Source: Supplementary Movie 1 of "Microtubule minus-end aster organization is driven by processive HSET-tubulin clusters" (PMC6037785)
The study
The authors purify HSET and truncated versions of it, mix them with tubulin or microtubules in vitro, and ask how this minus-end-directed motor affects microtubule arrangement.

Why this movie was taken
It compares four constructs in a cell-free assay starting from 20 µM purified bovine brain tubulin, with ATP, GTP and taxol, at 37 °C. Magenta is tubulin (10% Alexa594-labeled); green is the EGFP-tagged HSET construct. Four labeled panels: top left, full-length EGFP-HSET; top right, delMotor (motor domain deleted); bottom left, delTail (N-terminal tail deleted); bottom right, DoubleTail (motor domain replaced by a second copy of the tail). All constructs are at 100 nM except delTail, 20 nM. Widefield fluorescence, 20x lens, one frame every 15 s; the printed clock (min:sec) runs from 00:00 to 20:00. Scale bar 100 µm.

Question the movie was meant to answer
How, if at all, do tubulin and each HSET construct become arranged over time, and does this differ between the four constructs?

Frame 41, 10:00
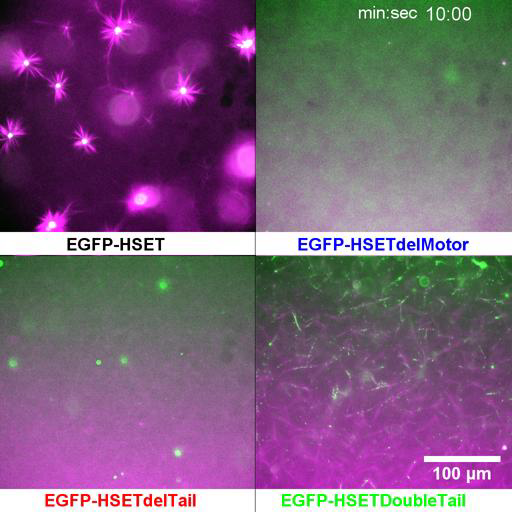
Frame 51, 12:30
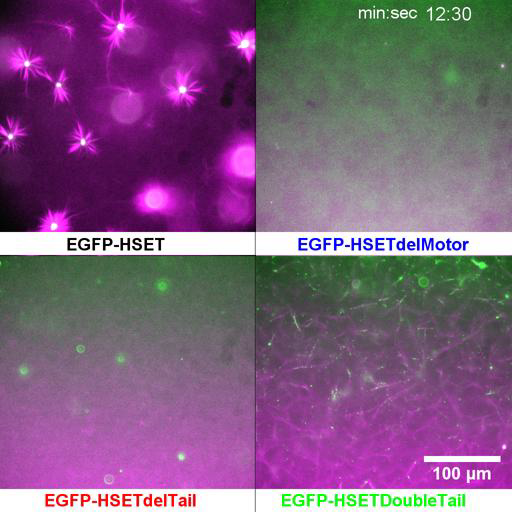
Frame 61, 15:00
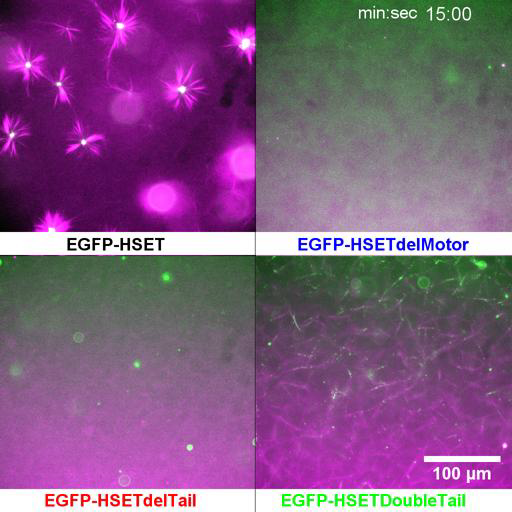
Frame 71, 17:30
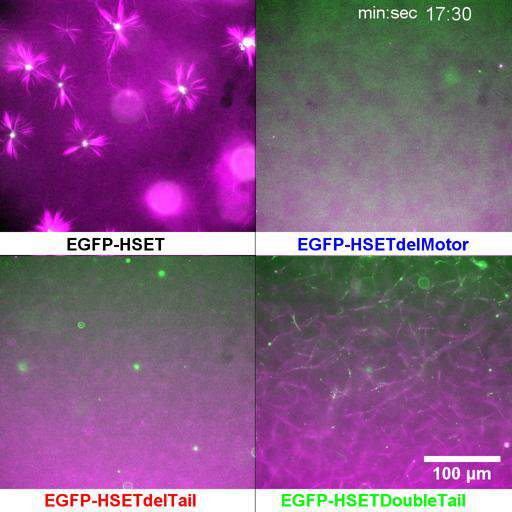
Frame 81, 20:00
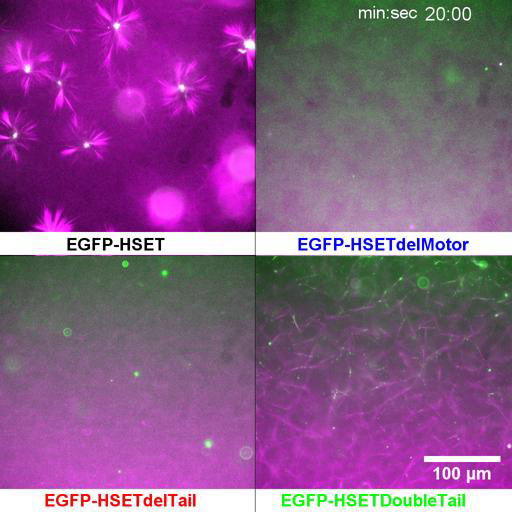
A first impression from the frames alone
A fan of microtubules leaves its own pole along a bridge while the two poles do not merge. A fan that sits against the lower central core around 16:00-16:30 moves away from it and becomes continuous with a slender bundle from the bipolar aster (clear from about 18:15). The notes measure the fan going from about 27 to 34 µm from its own core, about 55 µm from the bipolar aster throughout, while the cores separate by about 5 µm. Late asters may therefore exchange arms without fusing, which simple coarsening would not predict. Inference: if the fan is antiparallel to the bundle, crosslinking HSET would slide it apart or hold it by its distal end. The fan keeps a fixed distance from the bipolar aster, so it may be held there while its old core recedes, and not actively pulled across.

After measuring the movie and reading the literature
Microtubule bundle leaves its aster toward a neighbour
In a mix of purified tubulin and the motor HSET, one arm of a star-shaped microtubule array (1 of 10 arms measured) let go of its own centre and moved about 15 µm along a thin strand toward a neighbouring star, but it never reached that star's centre and the cause was not tested.

What cannot be settled comes first: this is one event, in widefield, with no polarity or bleach marks. Its cause is untested.

HSET gathers microtubule minus ends, so a formed aster should keep its arms rooted at the core. Here one arm does not. It is joined to the lower central aster at frames 46-52, clears at its base from about frame 55, and moves outward as a continuous band. Its centroid goes from 18 to 33 µm from its old core by frame 80. It is the only 1 of 10 arms measured to lose its base almost completely. It never reaches the neighbour's core, so 'exchange' is too strong.

The first report needs three corrections. The strand is present by 07:30. Between frames 55 and 70 the fan approaches the bipolar core at about 2 µm/min while the cores barely separate. Only after that does it keep its distance while the cores part. That late parting, 6.3 µm, is the largest change among 15 core pairs, so it is not general spreading. 'Held while its old core recedes' therefore fits only the second phase.

Is the strand the cause? The evidence is mixed. A clear strand lies beyond the fan and beyond the facing arm at the other end of the same bridge. Six other testable arms lack a comparable strand, yet all six extend and lose base signal, one almost as fast. The facing arm cleared least. In Movie 6, base signal falls in 21 of 24 sectors around two asters, but no sector clears fully and there is no consistent outward shift. Some of this dimming may be fading core glare. In Movie 8, inspected arms stay attached. Zero of three other movies repeat the event.

My account is a general late loosening, with the strand guiding and then holding this one arm (about 45%); loosening with the strand incidental is nearly as likely (40%). If the overlap is antiparallel, HSET would move a freed arm toward the other pole, as in the first phase, but would also tend to pull the poles together, and they part.

The paper calls the assay steady after about 10 min, shows this field only before release is complete and plots whole-field contrast. Fig. 5f shows a bundle moving into an aster, the reverse. The nearest paper opened says touching HSET asters fuse (PMC9388136). What remains new is one event. A useful next test is bleach-marked or polarity-marked arms with and without strands, in z-stacks.

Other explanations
1. General base loss and outward extension, strand incidental (about 40%). For: 6 of 6 strandless arms extend and lose base signal; R-105 nearly as fast; base dimming in 21 of 24 Movie 6 sectors. Against: only 1 of 10 arms clears fully, and it is the one on the strand; after frame 70 it tracks the other aster. Plus-end growth alone would not move a trailing edge outward; minus-end loss, release or sliding is needed.
2. Passive holding while the old core recedes, as the whole account (about 5%). For: frames 70-81. Against: frames 55-70.
3. Tilt or focus (about 7%). For: widefield, no z; fan dims and blurs late. Against: steady gap, continuous band, cores stay in focus. Not excluded.
4. New polymer on the strand while the old arm disassembles (about 3%). For: strand brightens. Against: one continuous band.

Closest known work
Nearest opened: PMC9388136 (Henkin 2022, keyword passages). Same: HSET asters of taxane-stabilised microtubules that interact. It says asters that came into contact fused. Differs: here two strand-linked asters 85-93 µm apart did not fuse and one arm left its core. What is left as new is one such event.
PMC6037785 (source, opened): same movie; bundle transport into asters and a sliding model, not release.
PMC6198040 (Roostalu 2018, keyword passages): HSET asters versus contracting networks; no arm release in passages read.
PMC7244531 (abstract only): kinesin-14 slides antiparallel microtubule pairs; no asters.
Hentrich and Surrey 2010 and Braun 2017 are cited there but were not read.

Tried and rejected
Fixed distance to the bipolar aster throughout: rejected. Strand forming late: rejected, present by frame 31. Strand needed for outward movement: not supported, 6 of 6 testable strandless arms also extend. Late core separation as general spreading: not supported, it is the largest of 15 pairs. Arm kymographs with free angle search jumped between arms and were replaced by a check, where several trailing-edge fits still rest on few frames and are not used. Movie 6 profile at frame 121 missed the cores and is ignored. HSET core fragment leaving with the fan: none seen. Searches for outward flow, hollow asters or arm exchange found no direct match, weak evidence of absence.

